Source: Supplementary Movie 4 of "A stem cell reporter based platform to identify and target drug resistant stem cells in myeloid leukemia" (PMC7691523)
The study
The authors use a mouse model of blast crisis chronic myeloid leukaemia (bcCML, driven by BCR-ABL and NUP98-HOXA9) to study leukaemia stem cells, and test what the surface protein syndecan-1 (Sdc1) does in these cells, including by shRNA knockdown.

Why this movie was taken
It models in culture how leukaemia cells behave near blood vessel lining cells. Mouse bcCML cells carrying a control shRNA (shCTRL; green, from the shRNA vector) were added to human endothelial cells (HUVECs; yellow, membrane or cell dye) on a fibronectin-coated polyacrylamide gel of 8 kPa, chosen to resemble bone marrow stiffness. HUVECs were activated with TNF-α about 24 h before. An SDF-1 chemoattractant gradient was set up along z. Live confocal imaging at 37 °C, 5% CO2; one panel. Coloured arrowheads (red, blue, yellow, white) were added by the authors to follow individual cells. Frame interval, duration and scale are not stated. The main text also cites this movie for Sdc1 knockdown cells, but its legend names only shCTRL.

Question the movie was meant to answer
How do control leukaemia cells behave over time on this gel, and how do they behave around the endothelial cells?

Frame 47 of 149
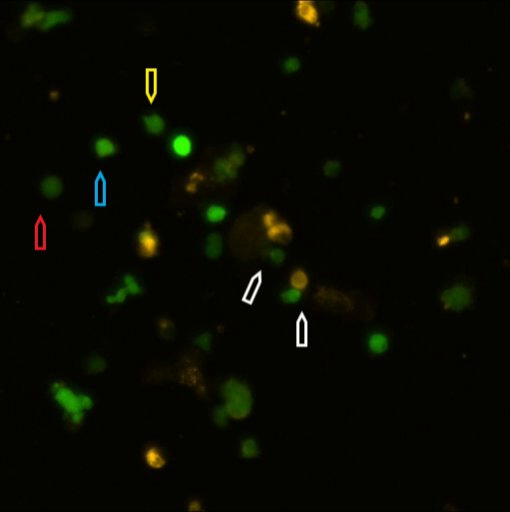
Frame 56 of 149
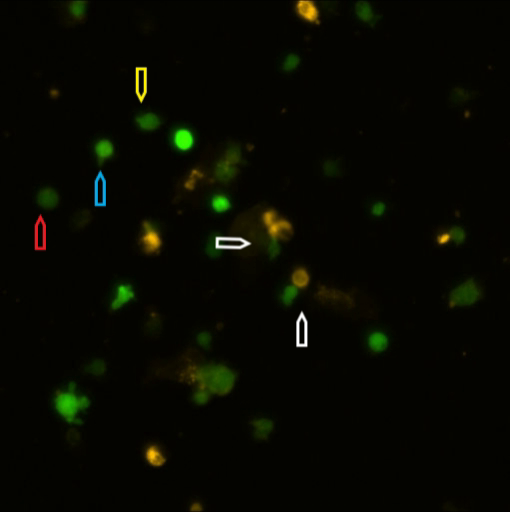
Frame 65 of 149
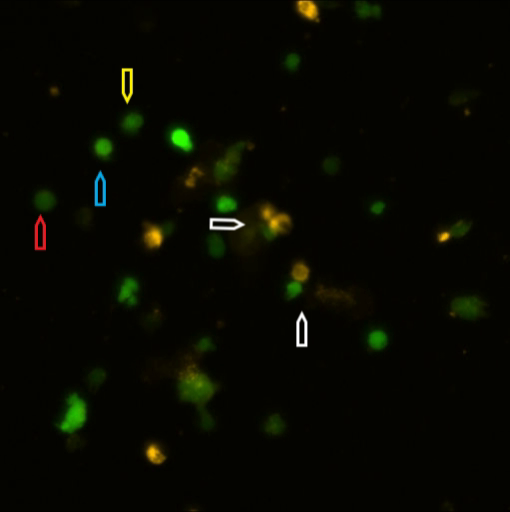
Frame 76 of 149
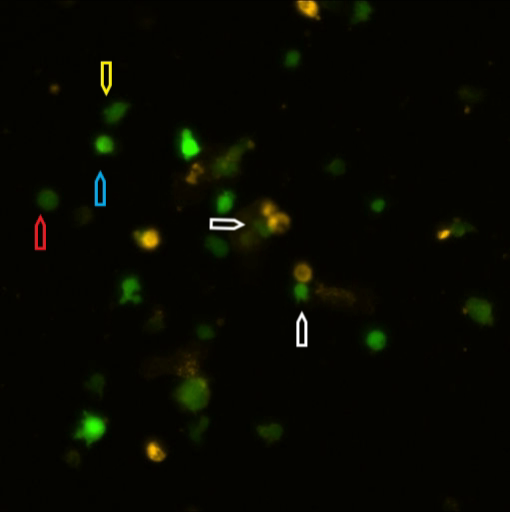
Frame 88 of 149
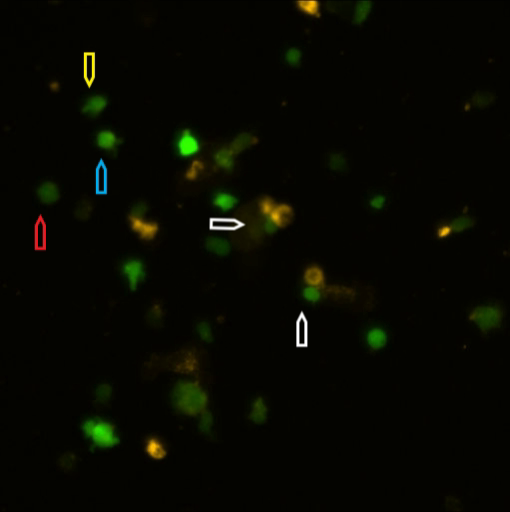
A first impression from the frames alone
A rounded endothelial-dye disc loses its outline as the upper leukaemia cell returns. Frames: a large, uniformly faint, rounded disc adjoins the bright HUVEC bodies from frame 1. Between about 51 and 68 its edge blurs and it becomes a less regular smear, while the upper white-arrowed cell extends into and closes on the cluster edge; it does not clearly regain its first outline. The notes do not explain this. Inference: it may be a thinly spread HUVEC retracting or changing focus, or a ballooned bleb of a dying HUVEC deflating, which would mean the leukaemia cell engages a dying cell. The coincidence may be chance.

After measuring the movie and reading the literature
Endothelial disc stays intact; dim cell overlaps it
In the one disc seen, the measurable edge stays in place throughout, so it does not deflate; the apparent smearing comes from field drift, the authors' arrow drawn over its left side, and a dim body, probably a second leukaemia cell, moving across it.

What could not be tested comes first. There is one disc in one movie, without z-stack or death dye. Part of its upper-left edge is under an arrow in the key frames, and its right side lies behind other cells. No other supplied movie shows HUVECs (0 of 3).

The first reader saw a faint endothelial disc lose its outline as a marked leukaemia cell returned, and suggested retraction, defocus or a deflating bleb. The disc is real, and so is the approach. The loss of outline is not supported.

The disc carries the HUVEC dye colour from the first frame. The field slides upward by 34 pixels, and from about frame 53 the authors' arrow is drawn over the left of the disc. With drift removed and arrows masked, 27 of 29 measurable edge rays stay within a pixel of their earlier position at frames 61-98, and 22 of 27 at frames 126-149. The lower-left edge also keeps its sharpness, and the measurement responds when a 10% shrinkage, a dimming or a blur is imposed. Against this, two rays move inward by 2-4 pixels at frames 61-98, beside the place the marked cell had just left, and five rays differ by 1-2 pixels at the end. A crude visible area falls from 2324 to 1573 pixels, but it excludes pixels covered by the arrow or the green cell. The dye floor stays at 14.0 and 13.8, while the median falls from 18.2 to 15.3.

The interior is what changes. A patch is present at frames 1-21, absent at 25-50, and present again at 57-99. Its added light is greener than the disc, 1.2-1.3 against 0.84-0.87, and close to isolated dim cells elsewhere. A dim body also appears at the lower-right rim. A second leukaemia cell crossing the disc's footprint is the likeliest reading, but it is inferred: the late rim body is less green, the comparison window is not clean at frames 63-80, and the patch is not followed continuously. It was there when the marked cell was 45 pixels away, so that cell's contact is not needed to produce it. Cause, depth and HUVEC health are untested.

The paper shows this field in Fig. 7f without mentioning the disc, and reports long contact with HUVECs. Supplementary Fig. 4 holds only expression controls. The nearest opened paper shows T cells crawling beneath activated endothelium, with depth proved optically. Here only overlap is seen. As stated, the finding is an artefact of drift, overlay and overlap.

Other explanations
1. HUVEC retracting or thinning: would need the edge to move; 27 of 29 measurable rays do not. A local change at the hidden upper-left or right edge is not excluded: about 5%.
2. Bleb of a dying HUVEC deflating: same evidence against, about 3%. Whether the disc is a stable bleb was not tested (no viability dye).
3. Focus change: slope constant, blur control responds; under 5%.
4. Patch is a HUVEC organelle, nucleus-region bulge or membrane fold: disc-coloured by eye and the late rim body has G/R 1.0-1.1, but the excess is greener than the disc (1.2-1.3); about 20%.
5. Patch is a protrusion of the marked cell: not at f1-20, when that cell is 45 px from the disc centre; possible for part of f57-99; about 10%.
6. Marked cell causes the change: one approach in one movie; patch signal correlates with distance -0.37 overall but +0.88 in the first 50 frames. No causal claim can be made.

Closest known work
Nearest opened: PMC5810271 (passages read): T cells cross TNF-alpha and SDF-1 treated endothelium and crawl beneath it. Same: leukocyte in the footprint of an activated endothelial cell. Differs: depth proved by DIC/IRM, normal T cells, monolayer. What is left as new: at most a leukaemia-cell example, with depth unproven. PMC4800500 (passages read): T cells on and under endothelium, told apart optically. PMC8437435 (passages read): neutrophils exit beneath endothelial protrusions. PMC7691523 (source, passages read): same field, long association only. PMC9944300 (abstract only): endothelial giant vacuoles. PMC5766835 (abstract only): AML degrades marrow endothelium in vivo; no single-cell deflation.

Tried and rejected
Half-maximum edge fits normalised to the interior showed apparent broadening and inward shifts (west arc half-radius 17.8 px and width 8.2 at f69-80), but showed the same at f1-12 (21.7, 8.0), because the patch raises the interior; their blur control barely responded (7.15 to 7.92), so fixed-level edges replaced them. Unmatched upper-left averages in a check varied 25.4-29.3 px because different rays were visible; matched rays replaced them. The first track of the marked cell followed the wrong cell; a check uses the right one. Whole-frame red falls about 8% gradually, with no step at f51-68. Searches for leukaemia cells engaging dying endothelium found no match; the search covers open titles and abstracts only.

